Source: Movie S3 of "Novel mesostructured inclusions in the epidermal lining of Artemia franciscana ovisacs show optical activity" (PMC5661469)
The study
The authors examine the epidermal lining of the ovisac (uterus) of adult females by stereomicroscopy, confocal and electron microscopy. They also film live animals to compare how the ovisac looks at different stages of reproduction. In this species the ovaries release oocytes into two lateral pouches (oviducts), where they undergo vitellogenesis; the ovisac is where eggs are fertilised and develop.

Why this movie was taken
It is one of three live recordings of the ovisac. It shows a male enclosing a female with his clasping organs. The animals were reared in the laboratory from dried cysts; the strain filmed is not stated. There is no stain or fluorescent marker, so colours are those seen in the stereomicroscope. Movies were recorded with a Nikon J1 camera on a Nikon SMZ25 stereomicroscope using incident-oblique or transmitted light; which one was used here is not stated. Single panel, no labels. Frame interval, real duration and scale are not given.

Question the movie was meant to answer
While a male holds a female, what can be seen in the female's oviducts and ovisac, and how does the ovisac surface look?

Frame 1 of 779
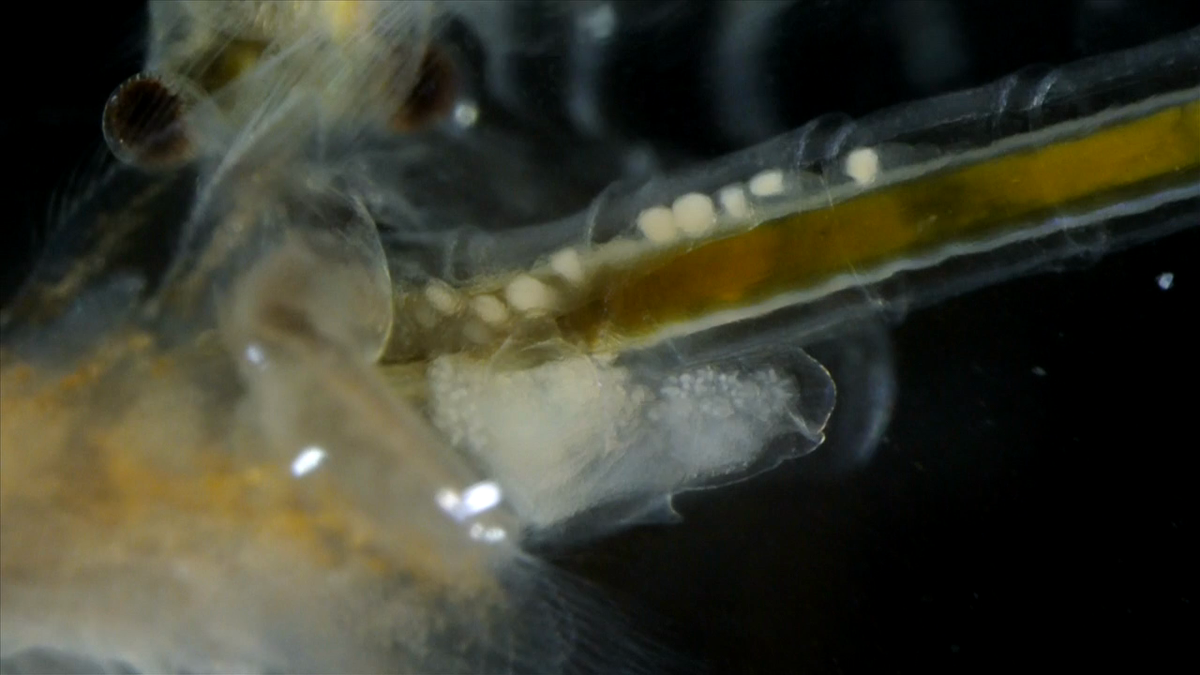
The male is holding the female in a clasp, probably precopulatory, with his large second antennae locked around her trunk just ahead of the ovisac. His stalked compound eyes lie above her back, and a thick clasper arm crosses her flank against the front of the sac. Such guarding is thought to keep a male in place until the female can be fertilised.

Her food-filled gut runs along the abdomen. Beside it, opaque cream oocytes sit in a loose single file in the transparent trunk, dense enough to suggest that they are already loading yolk. The row extends well back into the abdomen, so these are probably still in the tubular ovary, where other work places most yolk loading before a temporary stay in the oviducts (PMC11392275); the oviduct pouches lie lower, flanking the sac. Eggs then pass into the ovisac for fertilisation and develop there as embryos that become nauplii or shelled cysts.

Below the gut, the ovisac carries a dense whitish mass in front and a looser cluster of fine grains toward its tip. These grains are far smaller than the oocytes, so they are probably shell gland, known to form clusters of secretory cells in this organ (PMC3108945), although the front mass could hide pouch contents. The sac wall is clear and smooth apart from small points, with no glittering flakes, and no separate eggs can be made out inside. The recording tests whether oocytes or the sac surface change during clasping.

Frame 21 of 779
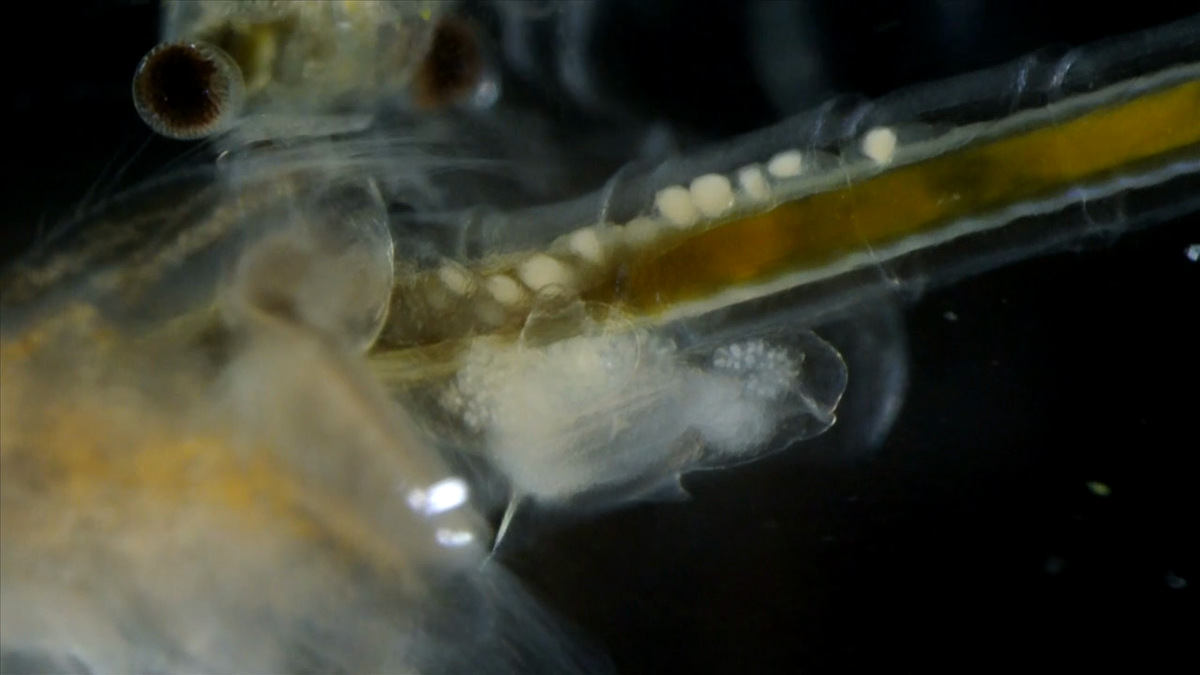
The ovisac is contracting while the clasp holds, probably through its own wall and gland muscles. The grain cluster near the tip stays spread at first, then within a few frames draws into a compact rosette and remains gathered to the end. Fine oblique streaks, perhaps muscle fibres, become clearer across the middle of the sac at the same time, and small lobules come out from the back of the front mass. The gap between the clasper and the front of the sac also opens, closes and opens again, exposing a thin spine each time, so some of this movement may be passive tugging by the male or by beating limbs.

The grains move as attached clumps rather than tumbling like loose eggs, and similar small lobules edge the front mass. Both points favour shell-gland tissue. The oocytes keep their order and spacing along the gut, riding with the trunk, so none is seen entering the pouches or sac.

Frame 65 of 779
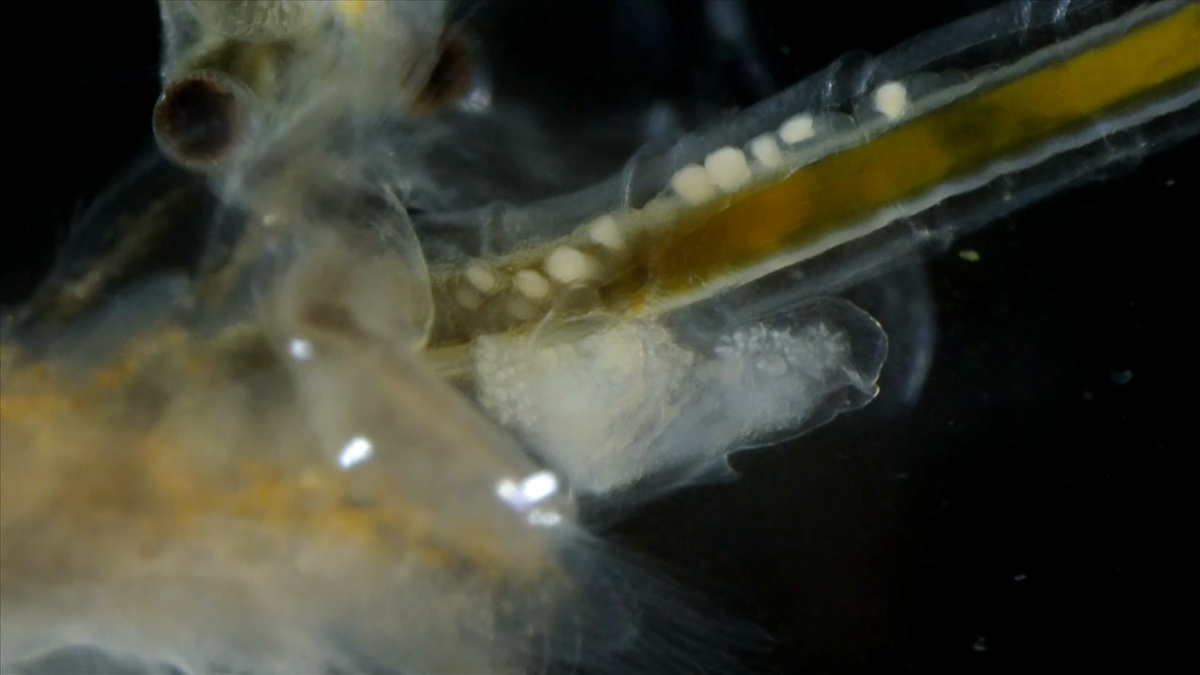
The female's ovisac recovers from its contraction and ends this interval with its rear tissue stretched toward the tip, probably as its wall muscles relax. The rear gland clump, a tight rosette at the start, first eases forward while still compact, then loosens into a band running toward the tip. The oblique streaks across the middle fade, lobules settle back and fine lobules show over more of the front mass, although a small change of tilt could add to that.

The male's clasper meanwhile rocks to and fro against the front of the sac in an even rhythm, covering the spine about four times, once every 13 frames or so. Such regularity fits a limb beat rocking the clasper rather than a readjusted grip. Several beats pass during one slow recovery of the sac, which already argues against each stroke shaping it.

The grains stretch apart without mixing, which supports attached gland tissue over loose eggs. The abdomen tilts slightly toward the female's back, and the yolky oocytes keep their order beside the gut, with no sign of ovulation or transfer to the sac.

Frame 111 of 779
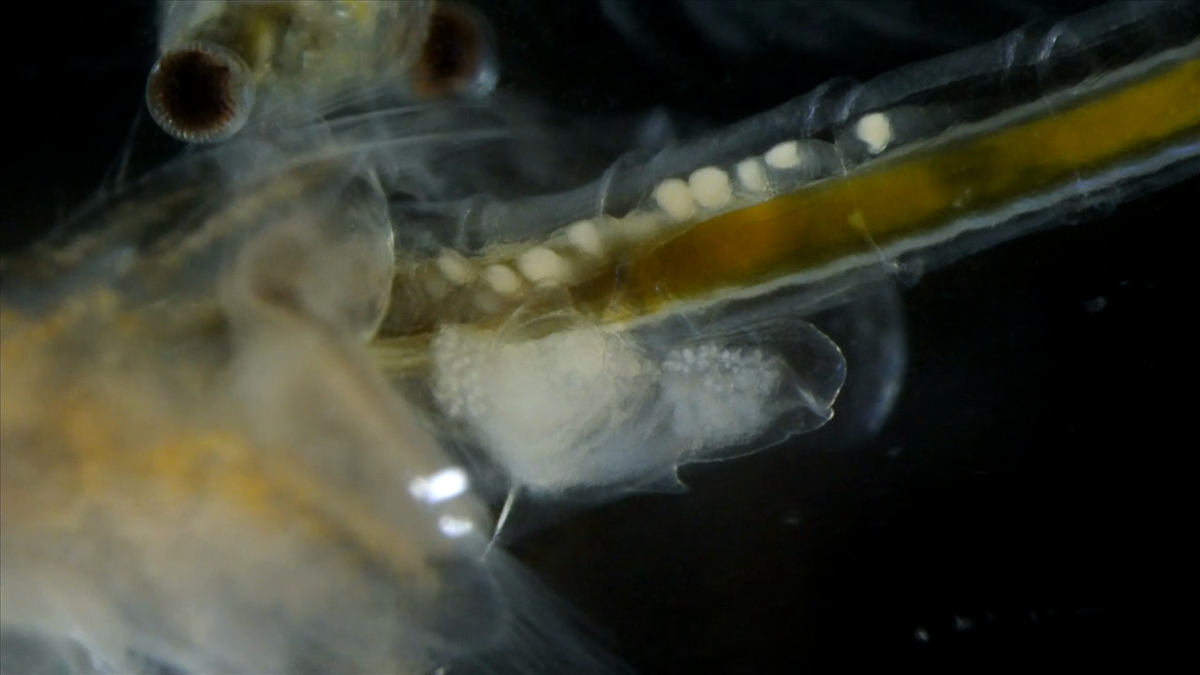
The ovisac goes through another contraction and recovery, and this time the change looks driven mainly by its own muscles. The rear gland cluster first pulls into a tight rosette toward the tip, while small rounded lobules at the back of the front mass are drawn out after it and oblique streaks cross the tissue between them. The lobules then settle back against the front mass as the rear cluster loosens into a broad, grainy patch that stays spread to the end.

The male's clasper does not follow this cycle. The gap exposing the spine is open and then nearly closed while the rosette is tight, and opens and narrows again while the cluster is spread. That weakens passive tugging as the main cause, though it could still add to the movement.

The lobules return to their places, as attached shell-gland tissue would. The yolky oocytes keep their order beside the gut, so the flexing is not visibly moving eggs; it may instead be stirring fluid or secretion.

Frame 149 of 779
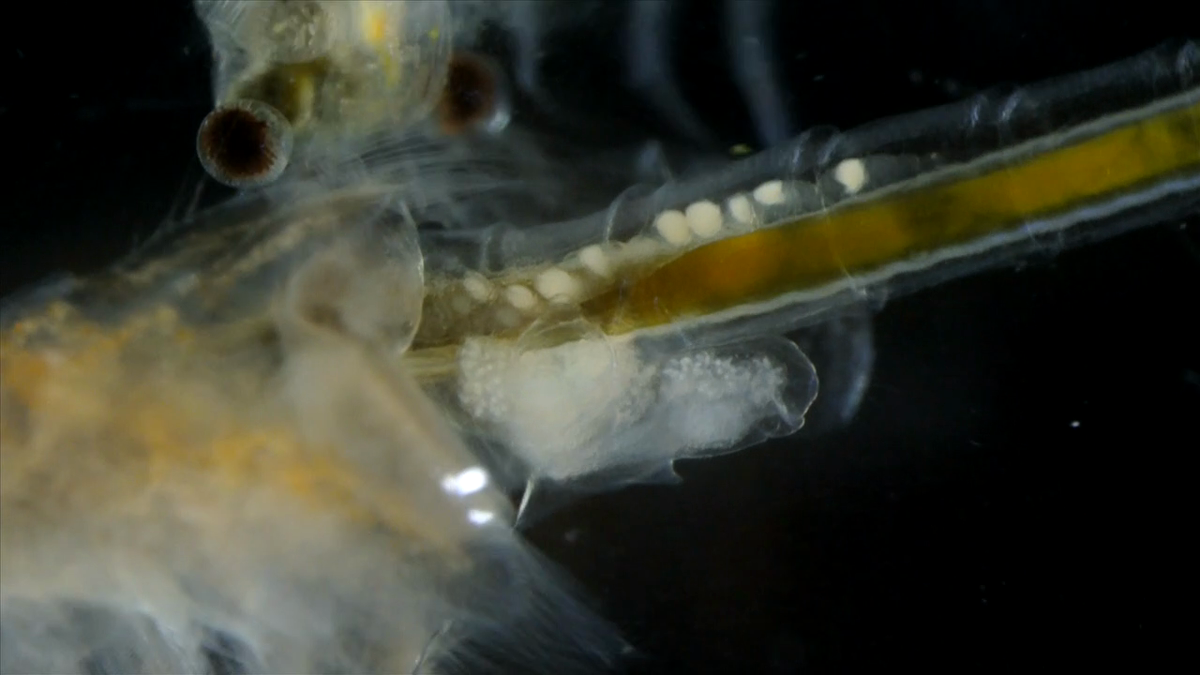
The ovisac completes another contraction and recovery, which now looks like a repeating cycle of its own wall muscles. Early on, the spread rear gland cluster pulls toward the tip into a tight rosette, while lobules at the back of the front mass bulge out after it and pale oblique streaks cross the tissue between. The cluster then loosens more gradually, ending as a long grainy band as the lobules settle back.

The male's clasper moves on a quicker rhythm. The spine beside it is hidden and exposed about three times during this one ovisac cycle, probably as beating limbs rock the pair. That mismatch further weakens passive tugging as the cause.

The same lobules come out and return, supporting attached shell-gland tissue. A thin, clear dome between gut and front mass keeps its place and may be part of an oviduct pouch, but no oocyte enters it. The yolky oocytes hold their order, so the sac is flexing without visible egg transfer.

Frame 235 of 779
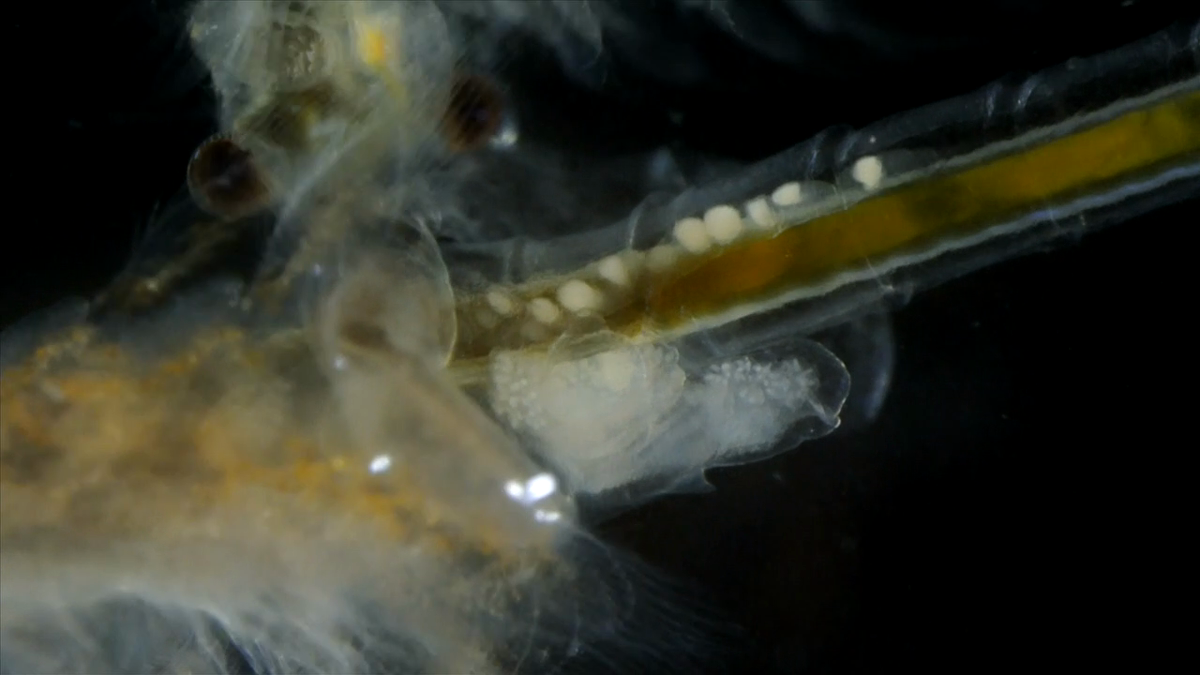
The ovisac keeps cycling on its own, going through one more contraction and recovery. The rear gland cluster starts spread, rounds up slightly, then pulls quickly toward the tip into a compact rosette near the middle of the interval, with oblique streaks and lobules drawn out from the front mass. It next shifts forward while compact and ends as a broad, grainy band. The repeat fits rhythmic shortening of the wall muscles, which may stir fluid or secretion, as no eggs are seen moving in the sac.

The male keeps his hold, with his clasper arm still across the front of the sac. The spine beside it is covered and exposed about seven times during this one ovisac cycle, so the sac does not contract with each stroke of the clasper.

The clear dome below the gut now shows a rounded margin continuing around the back of the front mass. This makes an oviduct pouch lying against or over the sac more plausible, though a better viewing angle may have revealed it. The yolky oocytes keep their order along the gut, and none enters the pouch.

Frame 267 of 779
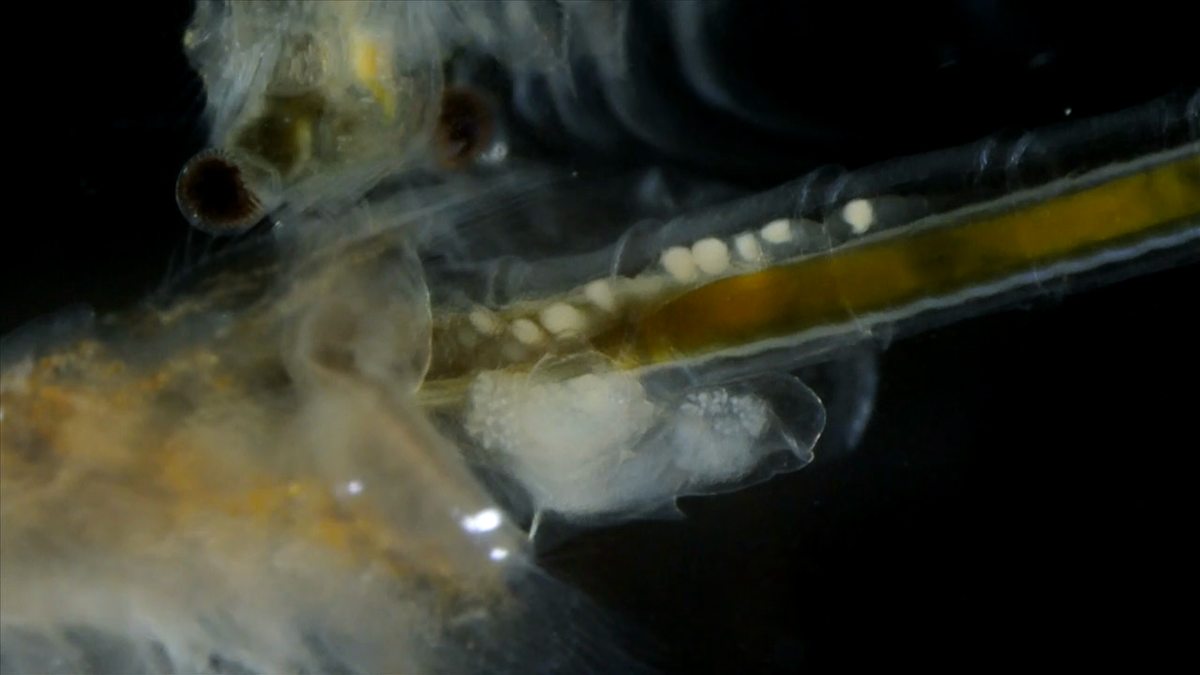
The ovisac contracts again, and the recovery shows clearly that the rear gland cluster slides forward before it spreads. It starts as a loose, grainy band, gathers fairly quickly into a tight rosette pulled toward the tip, then returns toward the front mass while still compact. It ends as a rounded clump with clear space between it and the tip. Lobules at the back of the front mass bulge out after it, then withdraw as the rosette comes back. Position and compactness therefore do not recover together, so separate muscle bands may shift and bunch this tissue, although a changing viewing angle could exaggerate its roundness.

The spine beside the male's clasper is exposed and covered repeatedly during this single cycle, further supporting a contraction rhythm that belongs to the sac.

The clear dome still overlies the front mass, and no oocyte enters it. The yolky oocytes keep their order beside the gut, so the movement still produces no visible egg transfer.

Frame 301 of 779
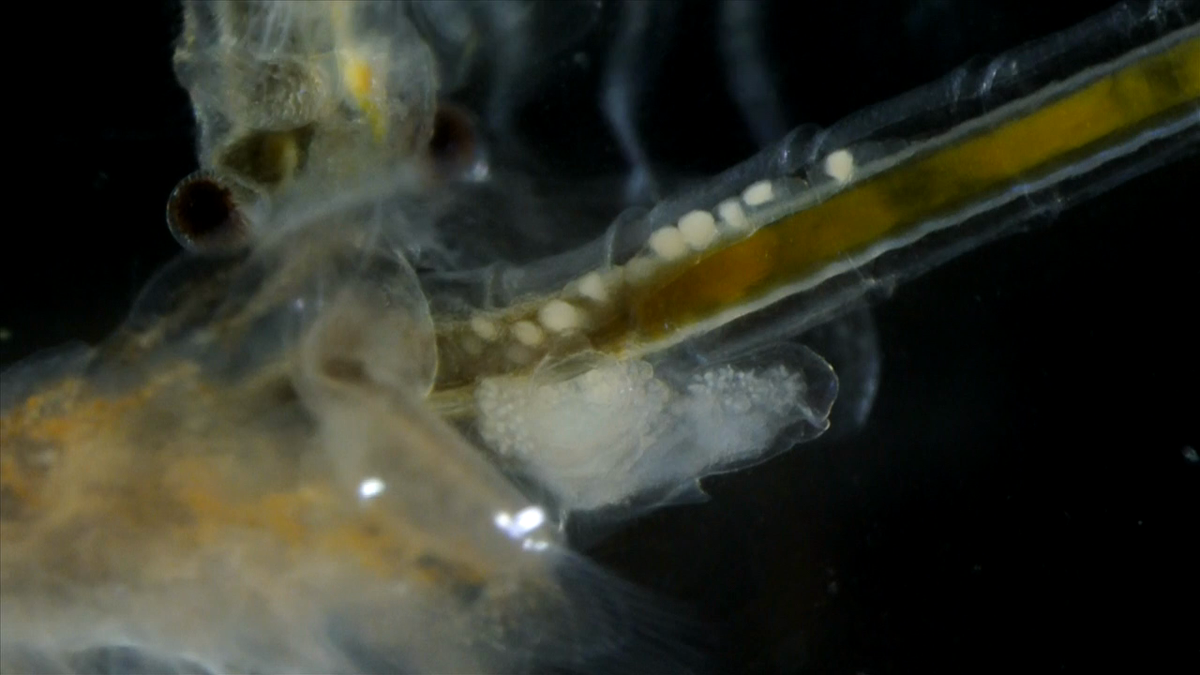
The ovisac spends this interval in a slow relaxation, with no new tight rosette visible. The rear gland cluster starts as a rounded clump, changes little at first, then stretches toward the tip and ends as a broad grainy patch. So the tissue shifts forward first and spreads later, probably as the wall muscles let go. Meanwhile the spine beside the male's clasper is covered and exposed repeatedly, again on its own faster rhythm.

At the end the female's abdomen swings about 7 degrees toward her back, and the sac turns with it by a similar amount, as one hinged body behind the clasp. The dorsal trunk muscles probably drive this. The gut margin is finely scalloped during the swing, which may be gut muscle contracting or the wall buckling as the trunk bends.

The oocytes ride with the trunk in unchanged order. The rearmost one lies in a clear, tapering sleeve that continues behind it, supporting an ovary rather than a pouch. Even with this bending, and with the sac tilting, no rosette forms and no oocyte enters the dome or sac.

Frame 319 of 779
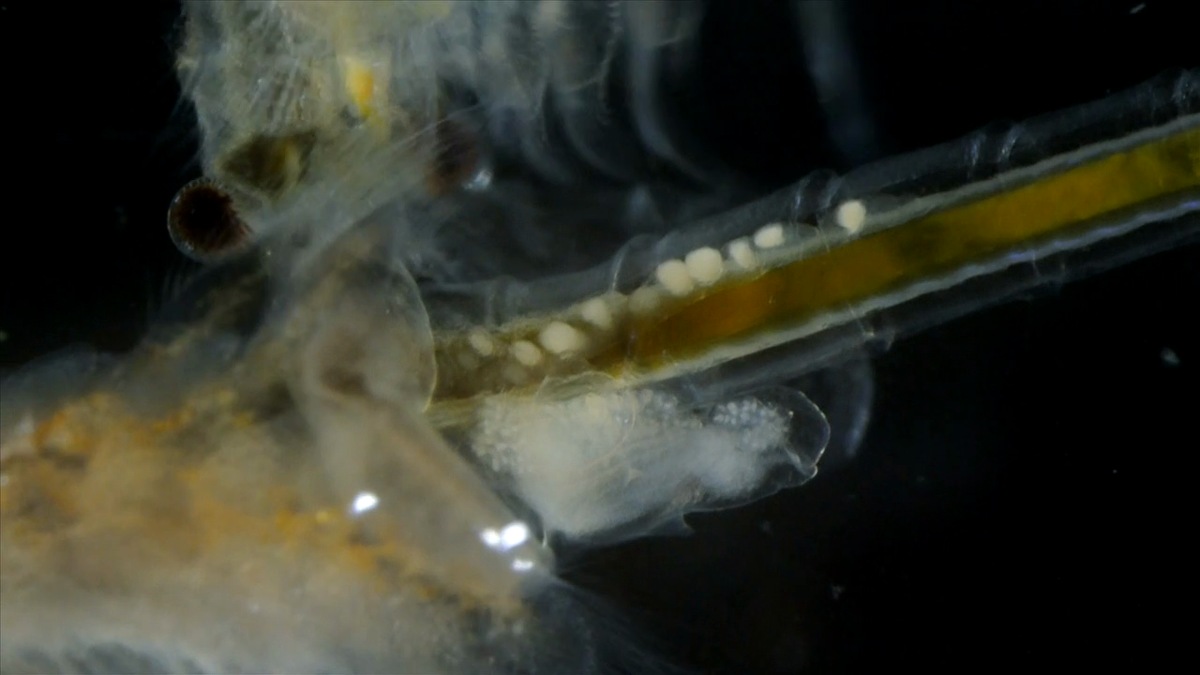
The ovisac contracts again after its slow relaxation. The rear gland cluster stays broad and grainy for the first half of the interval, then within about four frames pulls toward the tip into a tight, lobed rosette, which it still holds at the end. At the same time, small lobules are drawn out along the back of the front mass and oblique streaks sharpen across the middle, the pattern of earlier contractions. This one follows the last by about 68 frames, close to the earlier spacing, as expected of a wall-muscle rhythm.

The female's abdomen meanwhile swings gradually away from her back, reversing its earlier bend, probably by trunk muscles, and the sac swings with it. Ripples remain along the lower gut wall as the bend eases, favouring gut muscle over simple buckling. A dark patch in the gut contents keeps its place beside the rearmost oocyte, so this rippling does not visibly move food along.

The yolky oocytes keep their order, and none enters the clear dome or sac.

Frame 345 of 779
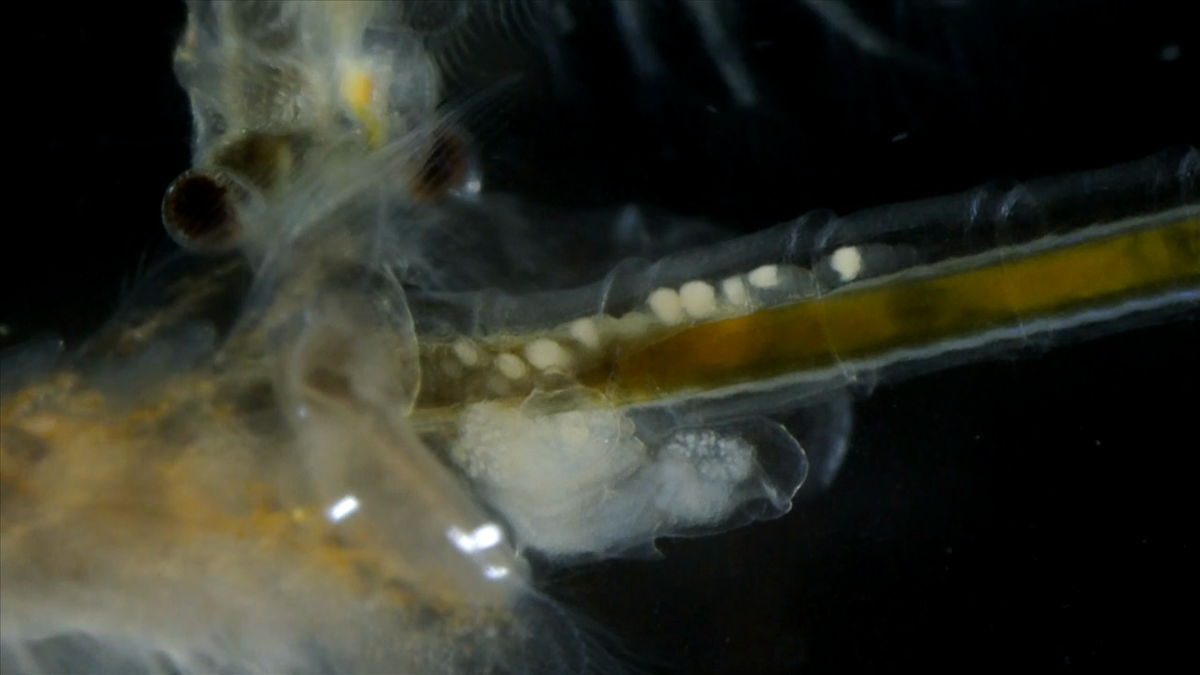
The ovisac recovers from its contraction, and its rear gland cluster rounds up and shifts forward before it spreads. The lobed rosette is still near the tip at first, then moves toward the front mass while staying compact and ends farther from the tip. The oblique streaks fade across the middle, while the drawn-out lobules withdraw and the front mass takes a rounder rear edge. This repeats the earlier sequence of moving forward while still bunched, so it is probably a regular phase of the wall-muscle cycle, although some tilt of the sac could contribute.

The female's abdomen keeps swinging away from her back, and the ripples along the lower gut wall flatten somewhat by the end. That makes buckling during the bend more plausible again.

Behind the rearmost yolky oocyte, the clear sleeve now shows faint rounded compartments, probably yolk-poor oocytes or nurse cells, supporting an ovary. No oocyte enters the clear dome or sac.

